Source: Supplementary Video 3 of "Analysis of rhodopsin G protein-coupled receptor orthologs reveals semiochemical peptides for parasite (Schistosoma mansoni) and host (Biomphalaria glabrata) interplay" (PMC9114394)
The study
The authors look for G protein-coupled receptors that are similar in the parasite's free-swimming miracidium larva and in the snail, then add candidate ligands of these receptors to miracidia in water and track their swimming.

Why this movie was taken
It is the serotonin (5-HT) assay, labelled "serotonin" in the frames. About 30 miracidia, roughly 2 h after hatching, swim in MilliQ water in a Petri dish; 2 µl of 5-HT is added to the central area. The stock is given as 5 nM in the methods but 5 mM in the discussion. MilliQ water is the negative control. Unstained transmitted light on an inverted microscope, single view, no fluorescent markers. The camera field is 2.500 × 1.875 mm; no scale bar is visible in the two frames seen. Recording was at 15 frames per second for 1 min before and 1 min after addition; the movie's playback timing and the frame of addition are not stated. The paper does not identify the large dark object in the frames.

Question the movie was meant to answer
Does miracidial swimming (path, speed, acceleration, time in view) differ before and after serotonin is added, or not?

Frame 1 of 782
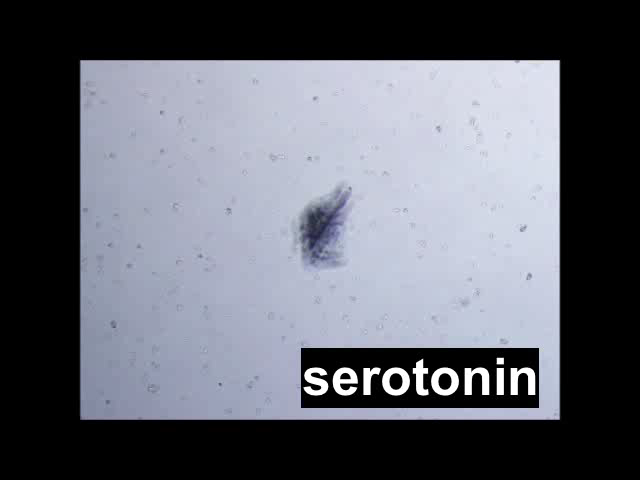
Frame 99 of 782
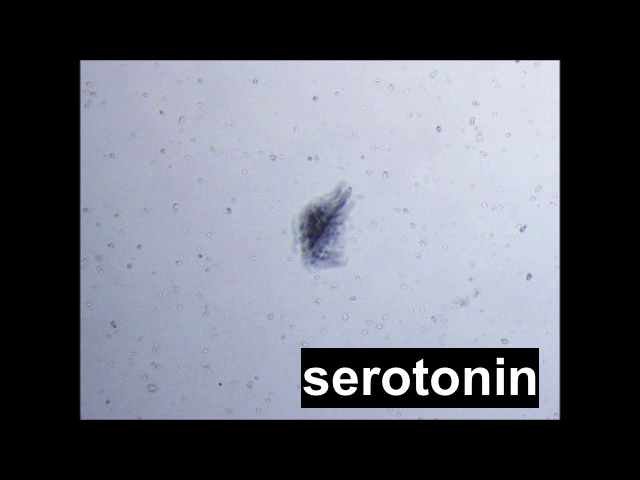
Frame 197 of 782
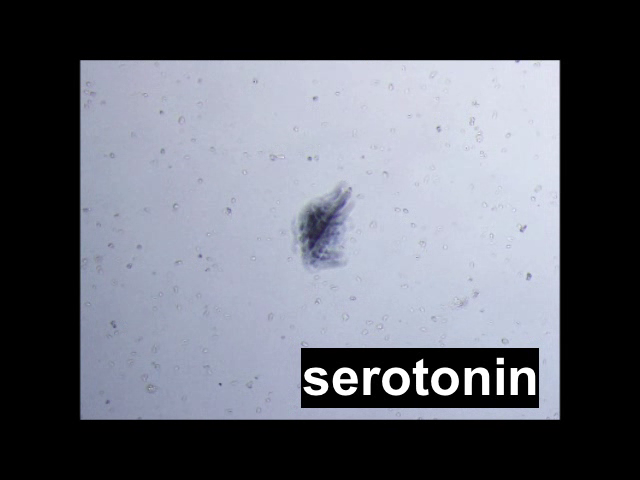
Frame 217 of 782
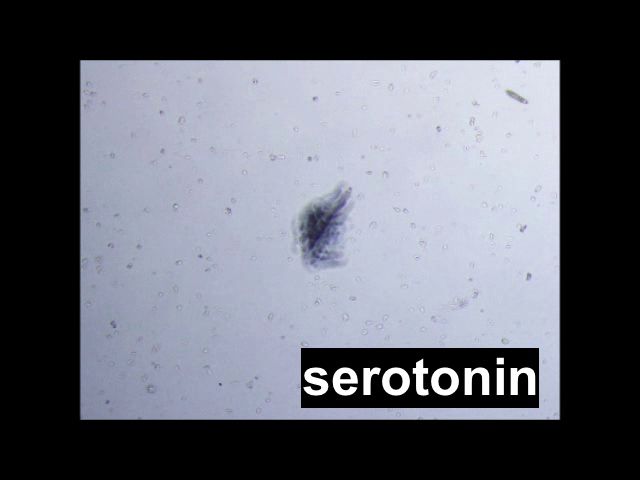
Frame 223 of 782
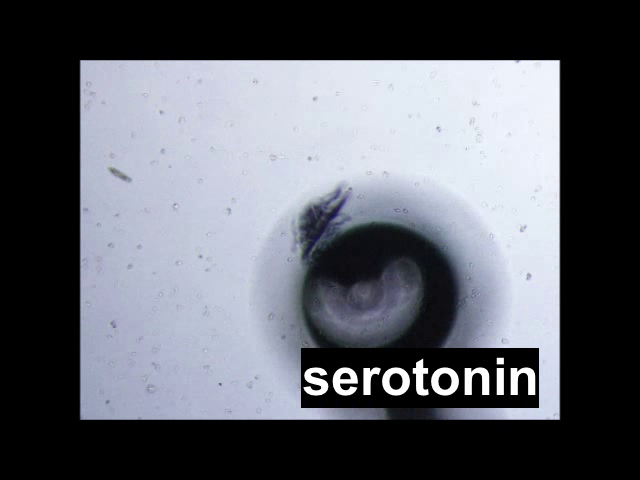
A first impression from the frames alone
The anomaly may be an empty centre before the drop, not a crowded centre after it. Seen: shaded water edges on two sides show a pool probably only a few fields across. Calculation: about 30 larvae spread evenly at 2.2 per 2.5 x 1.875 mm view need about 64 mm2 (about 9 mm across), plausible for such a pool; 0.4 per view needs about 350 mm2 (about 21 mm across), which looks too large. Inference: larvae may have been gathered at the rim, surface or another depth beforehand, and the drop redistributed them toward an even spread. This reverses the usual attraction reading. Scarcity in some outer views after the drop argues partly against it. Pool size and the exact larval number are unmeasured.

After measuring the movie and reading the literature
Centre under-filled before serotonin, over-filled after
In this one movie the larvae swam in a pool only about 14 mm wide, and its centre held about half its even share of larvae before the serotonin drop and more than twice its even share afterwards, so the drop did not simply spread them evenly; the cause is untested.

Two tests that would settle the claim cannot be run: nobody imaged the rim or the whole pool before the drop (0 of 4 movies), and no water-drop movie is supplied.

What can be tested is pool size, which the first reader could not measure. After the drop the operator pans in four directions and meets an edge each time. Registering the pans, the first trip closes to a few pixels, and 14 rim points fit one ellipse of 13.3 x 15.0 mm, about 33 camera fields. The Methods describe a 100 mm dish with millilitres of water; sister papers describe 100-200 ul pools, which fits better (inference).

Thirty larvae spread evenly would give 0.90 per field. The centre held 0.43 before the drop (109 frames) and 2.4 after it (189 frames). So the truth lies between the two readings: under-filled about two-fold before, over-filled more than two-fold after. The even-spread reading would need about 80 larvae; counting by rings gives about 38. Outer views after the drop average 1.05 per field, and 8 of 8 pan legs fall below the centre, but the legs range from 0 to 2.05, and the lower-left leg nearly equals the centre. Only 33 larva-frames support the outer mean, so the excess is an estimate.

The drop is not an instant stirrer: numbers rise over tens of frames and last to the end. In FMRFamide the centre goes from 0.39 to 5.8 and later 11, while outer views hold mostly 0-2; buccalin looks alike by eye. The sulfakinin drop also sweeps debris but brings no clear rise, though its batch size is unknown.

The pre-drop deficit is weaker. Its upper bound of 0.58 seen per frame lies below the 0.80 expected for 30 larvae and just below 0.66 for 25, from one pool and few independent visits. A search for blurred larvae found none. Rim gathering remains untested.

Against a serotonin response: time in the field is not significant (P=0.093), and the numbers of larvae tracked do not rise (12 to 13, 11 to 8, 9 to 11), though these were selected by path length and buccalin, whose view clearly fills, also shows 16 and 16. Acceleration does rise (P=0.0006). My own dwell and turning measures failed.

Playback is probably sped up or thinned (2.0 mm/s at 15 fps against about 0.9 in File S4); occupancy is unaffected. The paper gives neither occupancy nor pool size. Aggregation after snail cues is known from the same group. What is left is modest: part of the apparent rise may be a low baseline, the rest is local crowding of untested cause, in one movie.

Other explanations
Overlapping, so they need not sum to one. (1) As written: drop restores an even spread. Against: needs about 80 larvae in 157 mm2, against 30 +/- 5 stated and about 38 counted; outer views average 1.05. For: the LL leg at 2.05 and pan 1 total of 46.5. Probability 0.12. (2) Drop mechanics or a non-specific response gathers larvae. For: debris is swept by the drop; no water movie. Against: sulfakinin 1 of 1 without a rise (its batch size unknown and its contrast poor); paper text says MilliQ changed nothing. Probability 0.25. (3) Pre-drop deficit is chance or a smaller batch: 0.38 seen (up to 0.58-0.65) against 0.66-0.80 for 25-30 larvae, few independent visits. Probability 0.3. (4) Larvae at another depth before: blurred search found none; strongly defocused ones not excluded. Probability 0.15. (5) Rim gathering before the drop: never imaged; after it the outermost ring averages 1.07 per field, not enriched. Possible, untested, 0.25.

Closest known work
Nearest: PMC9589101 (opened, passages): same group and rig, 30 miracidia per 100 ul on a slide, 2 ul added; aggregation = more tracks per min, +154% with snail water, judged against MilliQ. Same: small pool, rise in view after a drop. Left as new: a measured pool, hence comparison with the pool mean before and after, and serotonin as the ligand. PMC6744689 (opened, passages): 200 ul pools; entries rise with susceptible-snail water, not pH-neutral water. PMC6358113 (opened, passages): same 2 ul assay and 4 ml wording; control peptide gave no significant aggregation. PMC12393456 (opened, passages): unstimulated miracidia in arenas; no edge-density result in the passages read. PMC12478192 (abstract only): Euglena distribution set by boundaries. No paper found with a serotonin density map or a pre-drop central void in miracidia (5 searches, open-access only).

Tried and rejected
Dwell and turning per visit: every second frame only, larvae move about 50 px between kept frames, median track one frame, so not used. Speeds differ with linking radius, not used for claims. Buccalin counts contaminated by debris (its pre-drop count reads up to 6), used by eye only. Unconstrained registration had false matches, replaced by axis-constrained matching and clump anchoring. Faint residuals (peak <=30) in 275-465 removed as debris, lowering 2.44 to 2.20. Sulfakinin bin 1351-1500 is the drop shadow, excluded.

